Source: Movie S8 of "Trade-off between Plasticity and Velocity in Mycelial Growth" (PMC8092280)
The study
The authors grow several species of filamentous fungi in PDMS devices with channels 1 µm wide and 50 or 100 µm long, narrower than the hyphae, and ask how cell polarity and growth rate relate when hyphae are forced to change shape.

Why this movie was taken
It tests a high osmotic condition, minimal medium plus 0.6 M KCl, used to lower turgor pressure. The fungus is Neurospora crassa expressing GFP-tagged chitin synthase CHS-1, which labels the Spitzenkörper (the vesicle cluster at the hyphal tip) and also septa while they form. Top panel: transmitted light (DIC), showing the device walls, a row of thin horizontal channels and the hyphae. Bottom panel: GFP (green) of the same field. One frame every 10 min for 15 h; clock in hours:minutes. Scale bar 50 µm. The stage was kept at 30°C.

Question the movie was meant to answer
Under high osmotic condition, how do hyphae grow and what shape do they take around the narrow channels, and where is the CHS-1 signal over time?

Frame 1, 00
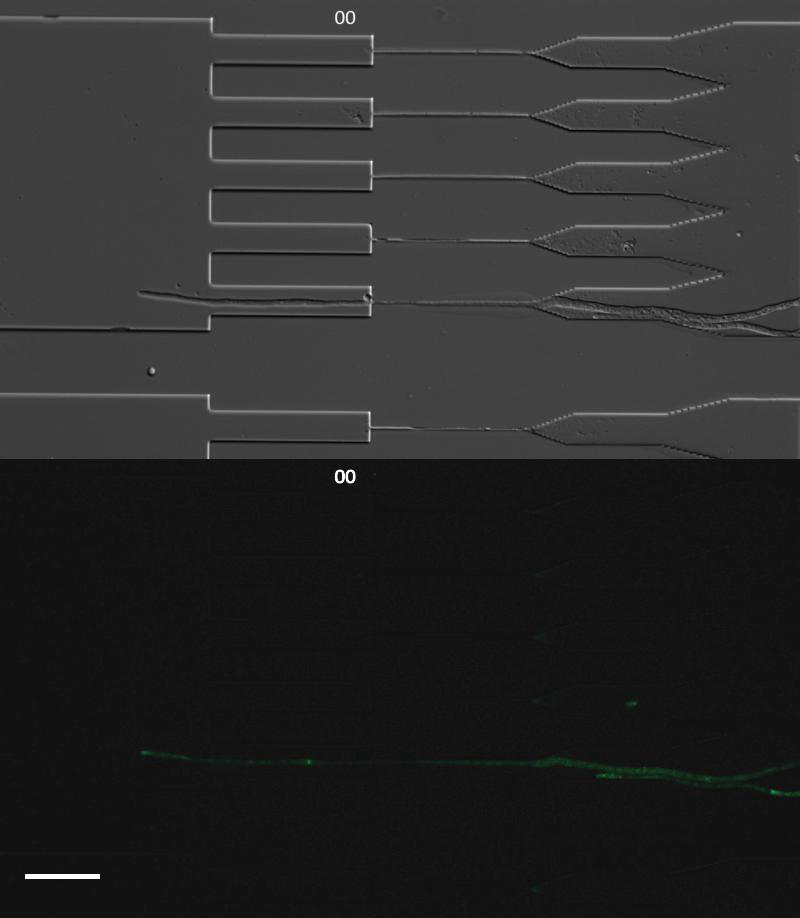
A Neurospora hypha is a walled tube that extends only at its tip. Motors carry vesicles along the cytoskeleton to the Spitzenkörper, which supplies the apex with membrane and with wall-building enzymes such as the chitin synthase CHS-1, while turgor stretches the newly made wall. A 1 µm channel forces this tube to become much thinner than normal, so the tip must keep its vesicle supply focused while squeezed and then rebuild its shape at the exit. In other work on fast-growing fungi, vesicles crowding into a confined tip can disturb polarity. Here 0.6 M KCl should lower turgor and probably slow extension, testing whether the tip then copes better.

One hypha has already made the passage. It entered from the funnel side, threaded a channel about 100 µm long, and now reaches roughly 150 µm beyond the exit as a single, nearly straight, unbranched tube, with no swelling visible there. CHS-1 is concentrated at its apex, consistent with a Spitzenkörper and retained or re-established polarity, though one frame cannot show growth. A second CHS-1 spot, well behind the tip, may be a forming septum. Broader hyphae behind the channel carry diffuse and patchy signal, and a second one lies alongside in the funnel. The neighbouring channels contain no evident hyphae.

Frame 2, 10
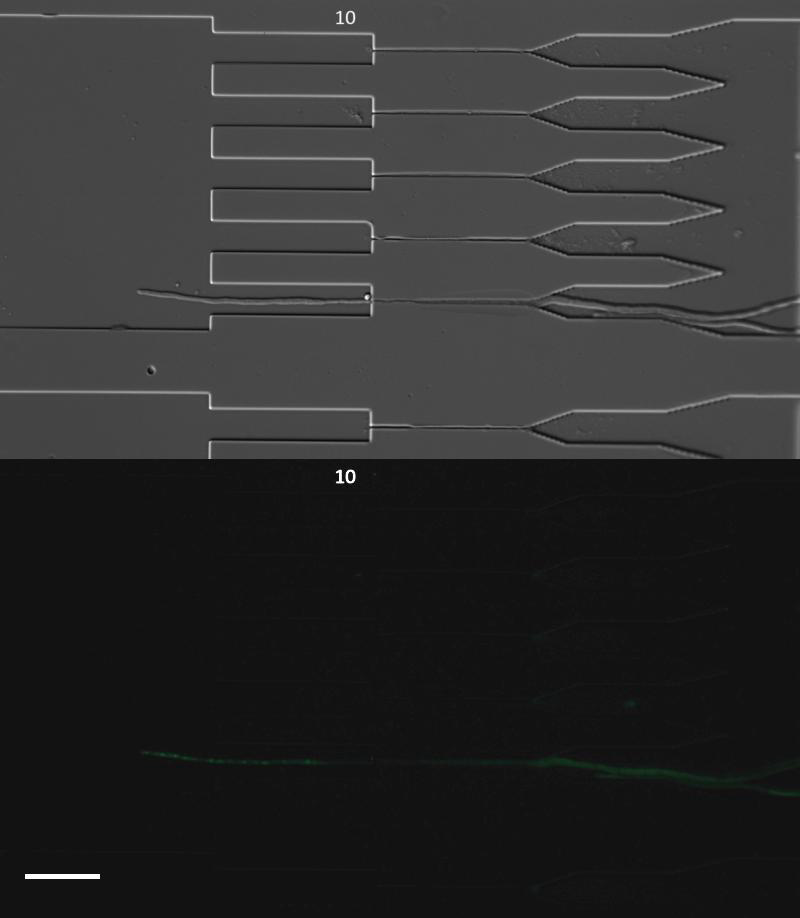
The leading hypha has stalled: its tip sits where it was 10 min ago, whereas in other work growing Neurospora hyphae usually advance several micrometres or more per minute. The shorter hypha in the funnel has not visibly advanced either, so the pause is not limited to the hypha that crossed the channel. High external KCl is a plausible cause, since less turgor leaves less force to stretch the apical wall, but these frames cannot separate that from handling stress.

CHS-1 has also lost its focus at the apex and now lies in small puncta along the tube beyond the exit. This fits a Spitzenkörper that disperses when extension stops, with the puncta probably being vesicles or other CHS-1-carrying compartments, although a focus shift may add to the dimming. The earlier note's reading of retained polarity is therefore weakened. The spot behind the tip no longer stands out, so a forming septum remains unconfirmed.

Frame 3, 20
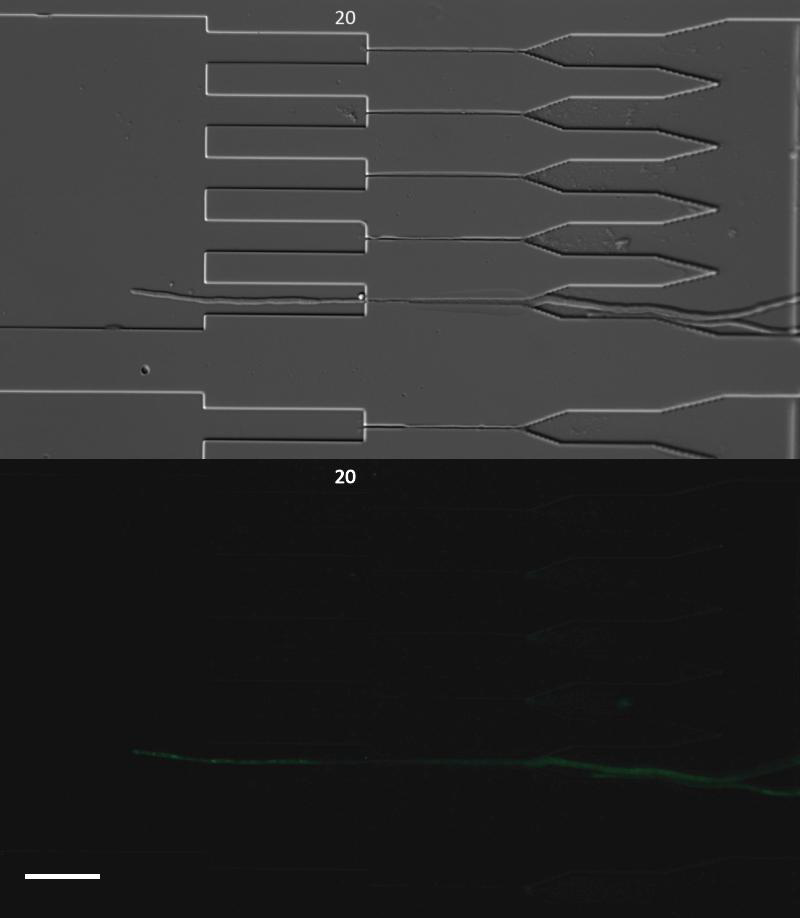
Both hyphae remain stalled: measured against the device walls, which shifted with the stage, neither the tip beyond the exit nor the one in the funnel has extended. Extension has therefore been negligible for about 20 min, probably because turgor has not recovered enough to stretch the apical wall. In other work, Neurospora under hyperosmotic stress activates the HOG-type MAP kinase pathway and accumulates glycerol, which draws water back in. A lag like this would fit that adjustment, but nothing here reports turgor or glycerol directly.

The leading tube keeps its width and outline, with no burst, swelling or new branch, so the cell looks arrested rather than ruptured. CHS-1 still has no clear Spitzenkörper at the apex. Its signal persists as fainter, less distinct spots and streaks along the tube, suggesting the enzyme is still held on scattered compartments, though focus could account for the softer look. Whether the tip can re-form its vesicle cluster remains open.

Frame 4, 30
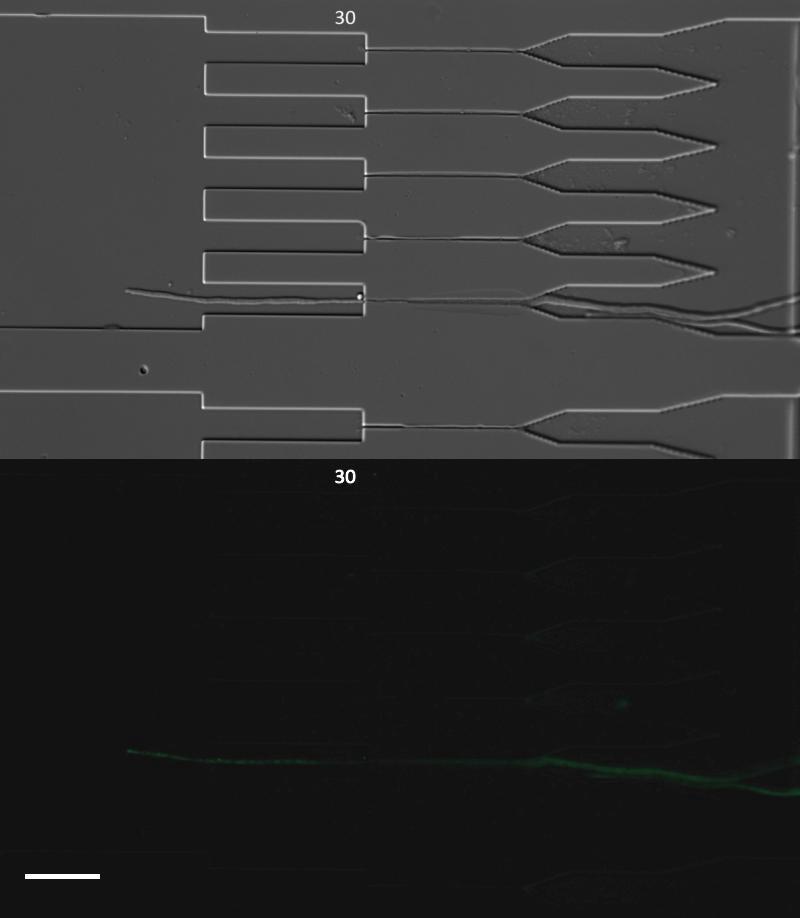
The leading hypha has probably begun to extend again, very slowly. Its tip lies about 3 µm farther from the channel exit once stage drift is subtracted, or roughly 0.3 µm per minute, far below the several micrometres per minute usual for Neurospora. The step is small, so the next frames must confirm it. The shorter hypha in the funnel shows no clear advance, so any recovery is not yet shared.

A tip restarting after a lag would fit partial turgor recovery through solute accumulation, which would let the apical wall yield again. CHS-1 is slightly brighter at the very apex, perhaps as vesicles begin to gather there, but puncta still line the tube behind it and no distinct Spitzenkörper has formed. Growth this slow may need only a modest vesicle supply. The tube stays narrow and unbranched, so the tip appears to be continuing along its old axis rather than setting up a new one.

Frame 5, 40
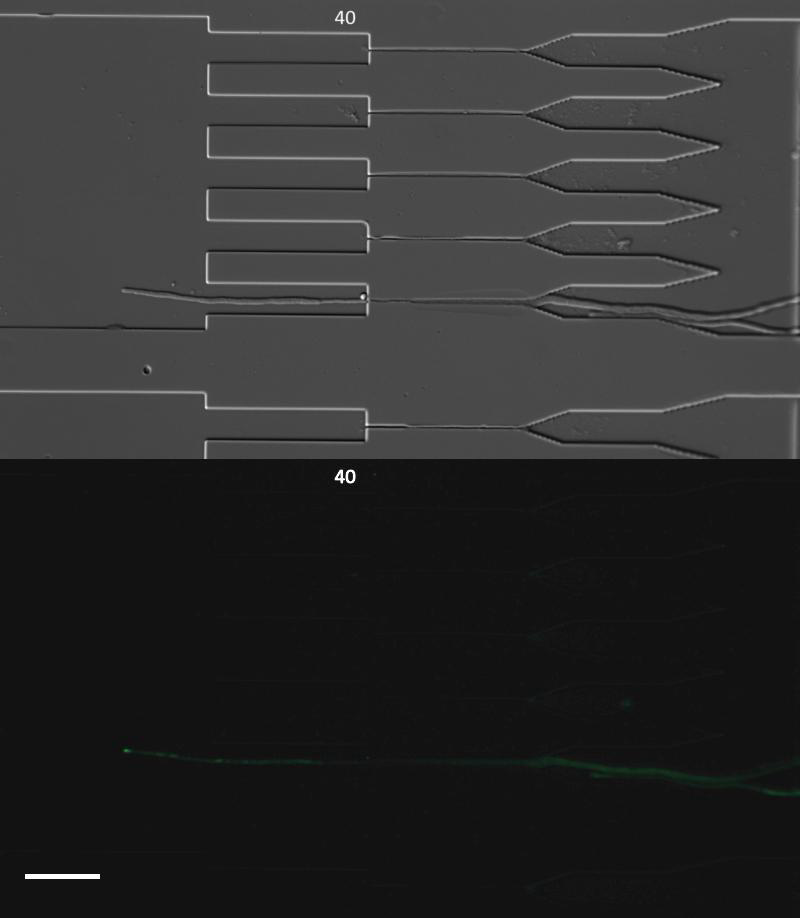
The leading hypha is growing again, and its apex is repolarising. Relative to the channel exit its tip has gained another 4 to 5 µm, about 0.5 µm per minute, which confirms the restart suspected at clock 30 and suggests it is speeding up, though it is still slow for Neurospora.

CHS-1 has gathered into a bright spot at the very tip, while the puncta behind it have become fewer and partly merged into streaks. Vesicles are probably being delivered to the apex again and held there as a re-forming Spitzenkörper. Slow extension was seen before this spot was distinct, so the tip may have begun to yield while its vesicle cluster was still rebuilding; 10 min sampling cannot settle the order. Recovering turgor through solute uptake or glycerol remains a likely but unmeasured cause.

The new growth keeps the old axis and narrow width, without swelling or branching. The shorter hypha in the funnel still has not advanced, so recovery differs between tips.

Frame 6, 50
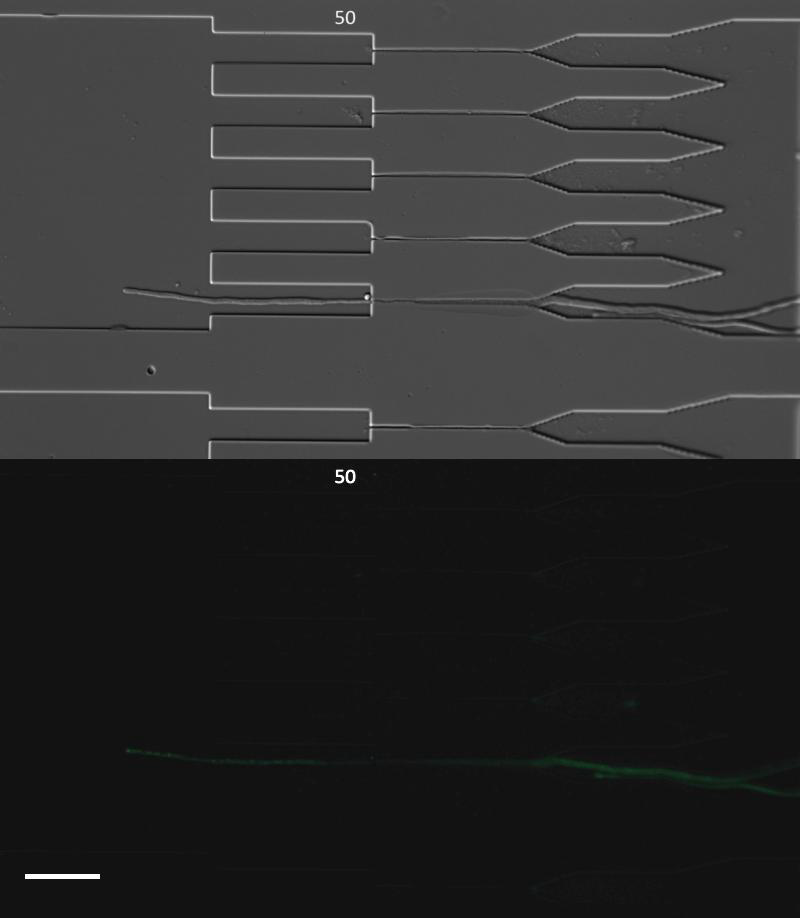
The leading hypha is slowing again, and its apex has not kept the vesicle cluster it was building. Relative to the channel exit the tip has gained about 2 µm in 10 min, roughly 0.2 µm per minute, less than half the pace of the previous 10 min. CHS-1 at the apex has faded from a distinct spot to a weak one, with small puncta again scattered along the tube behind it. The burst of extension and the repolarisation that came with it were therefore brief.

Slower extension and a weaker apical signal occur together, as expected if vesicle delivery and wall expansion depend on each other. Turgor may still be too marginal to keep the apical wall yielding, so vesicles gather and then disperse. A local focus change could also dim the spot, although CHS-1 in the funnel hyphae stays similarly bright, arguing against general bleaching. The shorter hypha remains arrested, and neither tip has swollen or branched.

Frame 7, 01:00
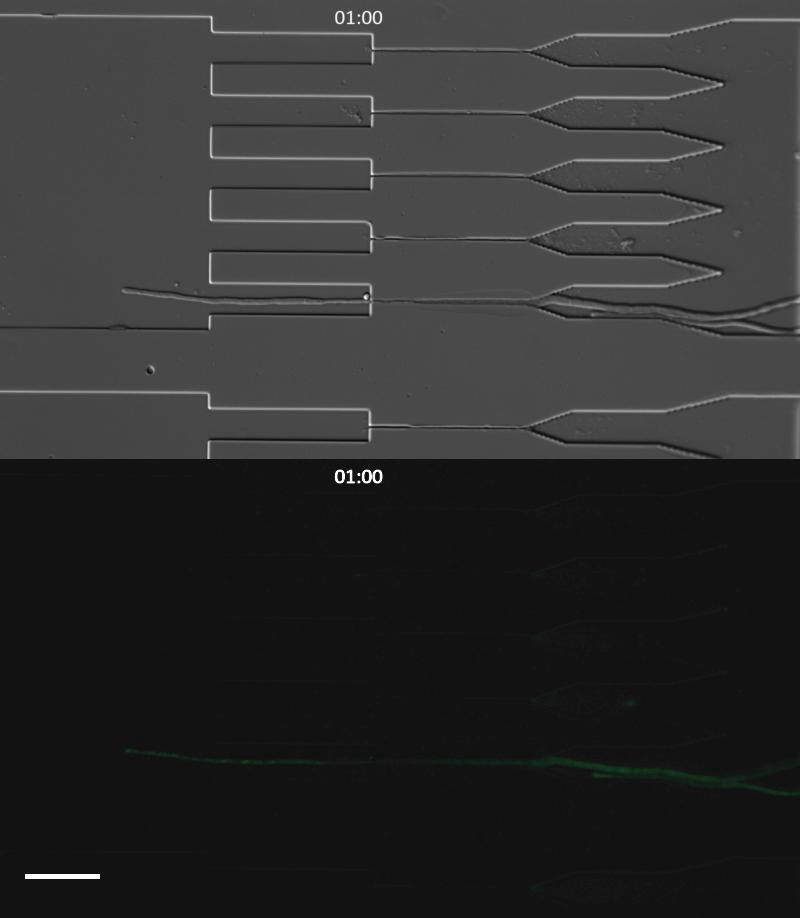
The leading hypha is arrested again. Relative to the channel exit its tip has not measurably advanced, so the near-stop at clock 50 has become a full pause and the restart at clock 30 to 40 was at most a short burst of under 10 µm. The shorter hypha in the funnel also shows no advance beyond the measurement limit.

CHS-1 remains only weakly enriched at the apex, and the puncta behind it have softened into a more continuous faint signal. The tip therefore still lacks a stable Spitzenkörper, although slight defocus could also blur the puncta. The hypha keeps its outline and its CHS-1, with no burst, swelling or branch, so it looks intact and held in check. Turgor hovering near the threshold at which the apical wall yields would probably give this stop-and-start behaviour, but damage to the tip or a weak supply through the narrow channel segment could do the same.

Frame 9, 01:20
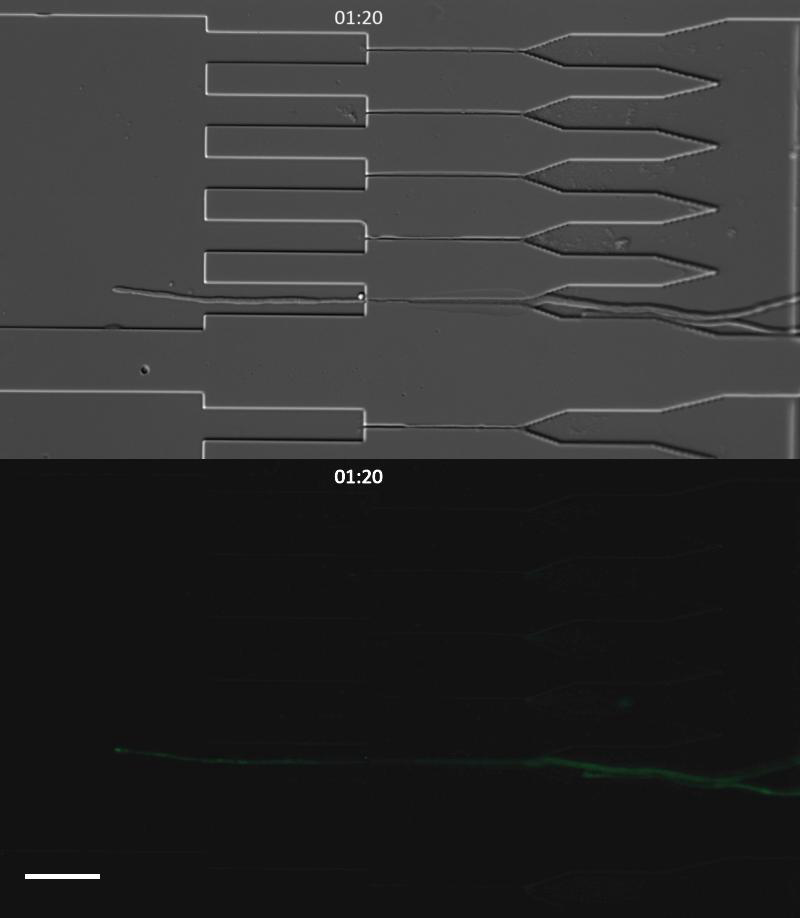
Both hyphae are now creeping forward, so the arrest at clock 01:00 was a pause rather than a permanent stop. Relative to the channel exit, the leading tip has gained about 3 µm in 20 min, roughly 0.15 µm per minute. The shorter hypha in the funnel has advanced a similar small distance toward the channel mouth, its first apparent growth.

CHS-1 has regathered into a compact spot at the leading apex, visible at both 01:10 and 01:20, while the signal along the tube behind has thinned. Vesicles are probably being held at the tip again as a small Spitzenkörper, although the similar spot at clock 40 did not last.

Slow growth in a hypha that has not crossed the channel argues against tip damage or restricted supply through the narrow segment as the main limit. A shared cause, such as low but recovering turgor, fits better, though turgor remains unmeasured. The leading tip keeps its old axis, without swelling or branching.

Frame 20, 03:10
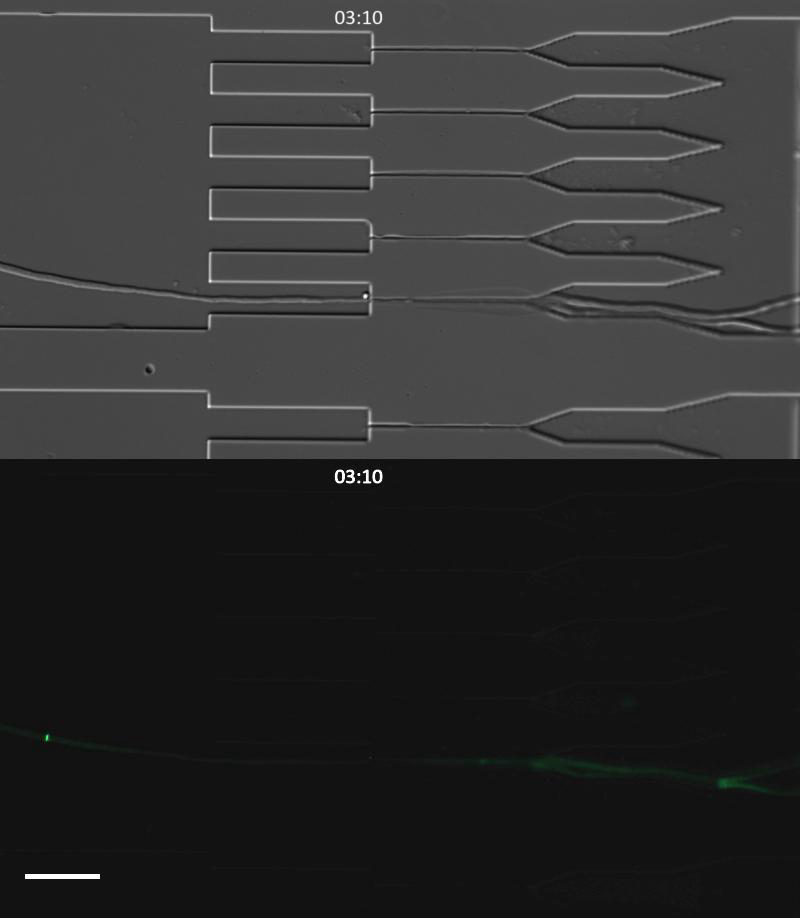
The leading hypha has left its stop-and-start phase and resumed sustained polarised growth. Between 01:20 and 02:20 its extension sped up steadily from about 0.4 to 1.5 µm per minute while CHS-1 at the apex became several times brighter, so the Spitzenkörper and wall expansion built up together. The tip left the view by about 02:30 after a smooth, unbranched, gently curved course. Recovered turgor through osmotic adjustment is the likely cause, though unmeasured.

The second hypha recovered in parallel. It advanced about 35 µm with a bright apical CHS-1 patch, but halted at the mouth of the occupied channel by about 02:30, and its patch had largely faded by 03:00, probably because the channel was full.

Both hyphae are septating behind their tips. CHS-1 spots lasted 20 to 30 min about 125 µm past the exit and in the second hypha, and a sharp bar now crosses the older tube about 215 µm past the exit. A spot inside the channel, fixed since 02:50 and now fading, is probably another septum.

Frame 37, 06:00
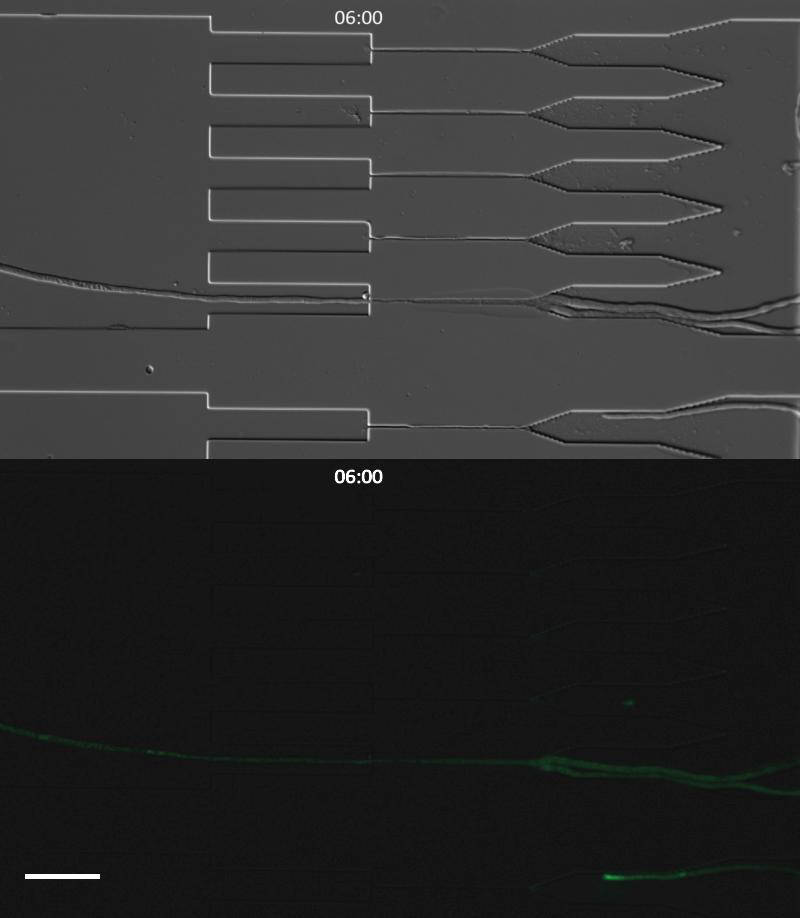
The colony is now sending fresh hyphae toward the channels, and one extends steadily despite the high KCl. It enters the funnel of a previously empty channel and hugs the wall. Between 05:20 and 06:00 its tip advances about 100 µm, roughly 2.5 µm per minute, with no stalls at this sampling. CHS-1 stays brightest at its apex, consistent with a sustained Spitzenkörper feeding growth, so hyphae here can couple vesicle delivery to wall expansion. Osmotic adjustment is probably sufficient by now. This tip has not yet reached the narrow channel.

The older tube is maturing behind its departed tip. Rounded bodies, probably vacuoles, first appeared in it about 03:30, were densest near 05:20 and are less prominent by 06:00; vacuolation is common in older compartments. The CHS-1 bar 215 µm past the exit dimmed over more than two hours, whereas a new bar about 77 µm past the exit lasted only from 05:00 to 05:20, so septa keep forming and lose CHS-1 at different speeds. The second hypha shows no clear passage beyond the channel mouth.

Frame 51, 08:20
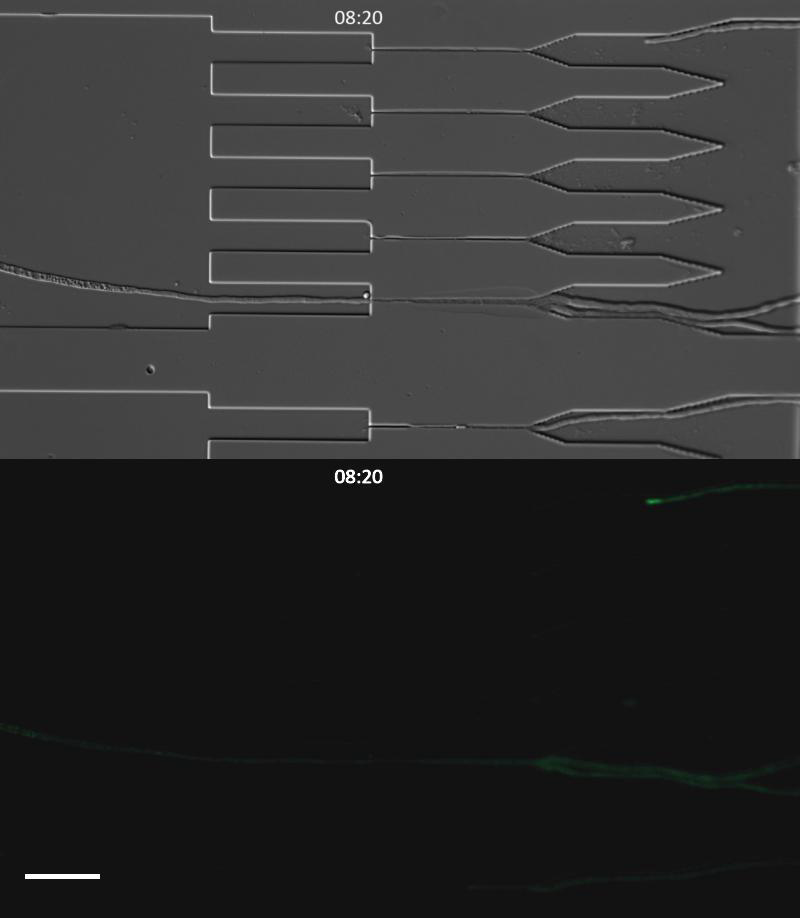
The hypha that was growing steadily at 06:00 entered its channel about 06:20, kept roughly 1.5 µm per minute until 06:40, then stopped by 06:50 nearly 40 µm inside. It has barely moved since, perhaps creeping a few micrometres after 08:00. Its apical CHS-1 dropped as the tip was squeezed and was still visible when extension stopped, then faded to a faint trace over the next 40 min. Final dispersal of the Spitzenkörper therefore followed the stop, although a reduced vesicle supply on entry could have helped to cause it. Marginal turgor could leave too little force to push a thin tip onward, and a blockage in the channel is possible.

A new hypha entering another funnel extends about 50 µm between 07:40 and 08:20, roughly 1.3 µm per minute, with CHS-1 kept at its apex. General growth arrest or bleaching therefore cannot explain the stalled tip, and osmotic adjustment sufficient for open growth does not guarantee passage.

In the older tube beyond the exit, the rounded bodies, probably vacuoles, are prominent again over a longer stretch, and CHS-1 is faint, consistent with continued ageing.

